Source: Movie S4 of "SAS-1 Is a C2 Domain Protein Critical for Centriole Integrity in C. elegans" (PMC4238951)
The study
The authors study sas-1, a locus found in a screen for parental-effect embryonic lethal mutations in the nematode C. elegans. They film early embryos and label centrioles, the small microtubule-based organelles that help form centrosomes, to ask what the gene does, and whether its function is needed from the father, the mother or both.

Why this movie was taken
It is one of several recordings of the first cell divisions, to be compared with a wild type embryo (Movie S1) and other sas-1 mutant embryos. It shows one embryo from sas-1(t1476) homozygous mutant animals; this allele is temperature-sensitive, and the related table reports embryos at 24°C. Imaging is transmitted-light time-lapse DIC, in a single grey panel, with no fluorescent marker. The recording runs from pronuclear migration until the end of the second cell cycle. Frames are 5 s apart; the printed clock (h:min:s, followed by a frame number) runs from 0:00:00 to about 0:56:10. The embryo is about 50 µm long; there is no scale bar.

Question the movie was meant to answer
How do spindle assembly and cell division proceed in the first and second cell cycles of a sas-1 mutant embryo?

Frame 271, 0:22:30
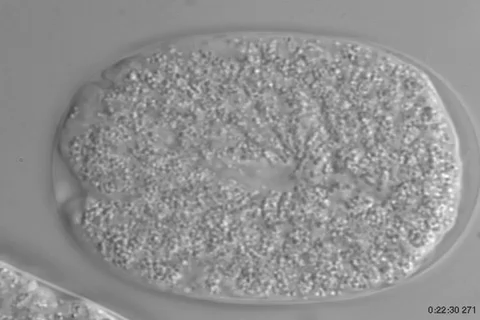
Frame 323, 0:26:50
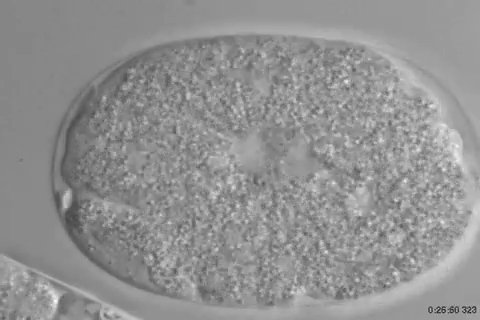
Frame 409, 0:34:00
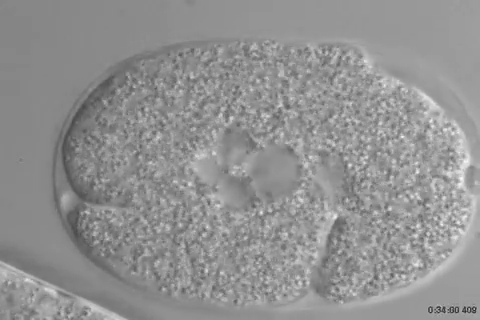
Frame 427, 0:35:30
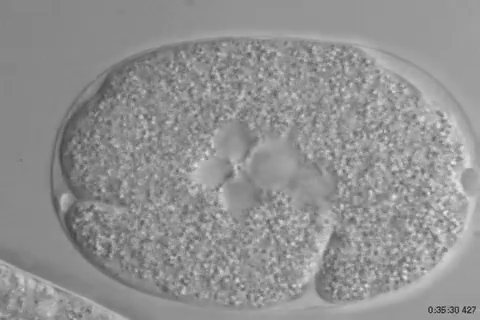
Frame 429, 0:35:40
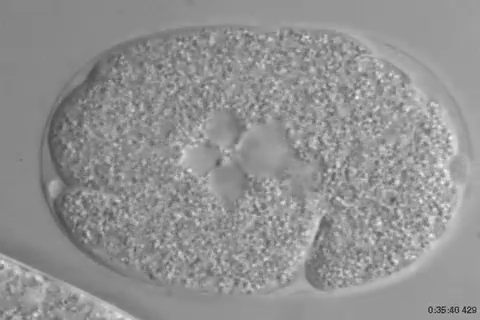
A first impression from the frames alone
One focus becomes three, an odd number that simple centriole duplication does not predict; a hidden fourth pole at the bend is possible. Frames: one radial granule array in mitosis 1 and three foci in mitosis 2, with a touching pair of nuclei re-forming at the bend. Established knowledge: centrioles normally disengage and duplicate once per cycle. One two-centriole centrosome should therefore give two poles next time, and two unseparated centrosomes should give four. Inference: three poles need unequal centriole loss, fragmentation, an acentriolar focus, or two poles lying together at the bend. With two poles there, the arch would be two bipolar spindles end to end, and mitosis 1 would have held two unseparated centrosomes rather than one survivor. The two readings imply different defects, loss or separation failure.

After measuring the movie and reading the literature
One main spindle pole, then three
In this mutant worm embryo one dominant spindle pole in the first division is followed by a three-pole spindle in the second, which is what the authors say the movie shows and which they explain by damaged centrioles, although a faint second pole in the first division cannot be ruled out.

Wild type C. elegans sperm bring two centrioles, and the first spindle has two poles. In this one sas-1(t1476) embryo the first mitosis is dominated by one. Granules line up on a central array from about frame 257, and its radial score exceeds all 72 local maxima taken from non-mitotic frames.

Whether it is the only pole is less certain. A tapering clear streak runs to its right, and the streak's end carries a weaker radial peak in seven of seven windows starting at frames 265-301. Its score is about that of the weakest pole in mitosis 2, and 3-10% of null maxima match it. I see no distinct aster there, but I cannot exclude a faint second pole.

In the second mitosis there are foci at the left end, the bend and the right end of a V-shaped figure. The left and bend foci reach the null's 95th percentile in 4 of 5 windows each; the right clearly in 1 of 5, and it lies near a furrow that also produces peaks. The anatomy supports it: clear zones at the ends and bend, and four nuclei, one at each end and a touching pair at the bend.

The nuclear pair does not reveal a hidden fourth pole, since one pole shared by two arms gives the same result (inference). No stable double focus appears at the bend; pairs closer than about 3 µm or stacked in depth would be missed.

The paper reports the main result. The legend calls this embryo tripolar in the second cycle, and Table S1 counts 5 of 33. Of nine such embryos filmed with GFP-SAS-6, four kept it at all poles and five had at least one pole without it. In Fig. S2 one pole seems to split off an existing one, and the model has the sperm centriole breaking apart. Paternal labelling shows normal disengagement and mostly a single SAS-4 focus by mitosis, arguing against failed separation of the kind seen after separase depletion. Work on ssna-1 shows directly that sperm centrioles can fracture and give extra poles.

None of three other sas-1 movies opened is tripolar, and the wild type divides normally, which fits the reported frequency.

So three poles after one dominant pole is real in this embryo and is already in the source paper. The cause is untested here: DIC carries no centriole marker. The reader's loss and fragmentation options match the paper; the hidden fourth pole is unsupported.

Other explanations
1. A faint second pole already in mitosis 1, so two unequal poles became three (about 30%; compatible with a tripolar second spindle). For: the right-hand peak and tapering streak, and a nucleus that re-forms far to the right. The paper lists mitotic embryos with two MTOCs, some lacking markers. Against: no distinct aster seen by eye; the scores (0.046, 0.053, 0.053) are matched or exceeded by 10%, 3% and 3% of null maxima; the authors report 41/46 first divisions monopolar. This weakens the reader's count of one.
2. Hidden fourth pole at the bend: two bipolar spindles end to end, two unseparated centrosomes in mitosis 1 (about 5%). For: two nuclei at the bend; poles closer than about 3 µm or stacked in depth are unresolved. Against: no stable double focus; a shared pole predicts the same nuclei. The paper finds no disengagement defect, a single paternal GFP-SAS-4 focus by mitosis in almost all embryos from mutant fathers, and two separate SAS-4 foci in some mutant embryos.
3. The right focus is bundled microtubules or a furrow or edge effect, leaving two real centrosomes (about 8%). For: weak scores, furrow peak nearby. Against: 563-571 scores, its own clear zone and nucleus. A pole without centrioles is not this rival.

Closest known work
Nearest: PMC4238951 (source, opened): same embryo, same finding, same proposed mechanism. Nothing is left as new except the two unresolved details above.
PMC12141670 (opened at matching passages): ssna-1 loss makes sperm centrioles fracture, with tripolar spindles; zyg-1(it25);ssna-1 doubles show both monopolar and multipolar spindles, which its authors liken to sas-1. Different gene, fragments marked.
PMC12599939 (opened at matching passages): sas-1 null; integrity, not the onset of assembly, fails.
PMC3722485 (opened at matching passages): separase depletion gives monopolar first spindles with two discrete centrosomes, the defect behind rival 2, in another gene.

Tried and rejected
Coarse and fine radial maps for a second pole at the bend: no stable pair; in-plane limit about 20-30 px from synthetic asters added to an early, non-mitotic background, not to the noise at the bend. Random-point null (p 0.000-0.043 at nearly all sites): rejected as too lenient because the sites were chosen as maxima, and replaced by the null of 72 local maxima. Count of positive sectors as evidence: rejected, 13/72 null maxima reach 8/8. Pole birth order through prophase 2: rejected, gaps between nuclei and the furrow score alike. Pole counts by map in S1 and S3: unreliable. My first statement that no second focus competes in mitosis 1 is withdrawn.

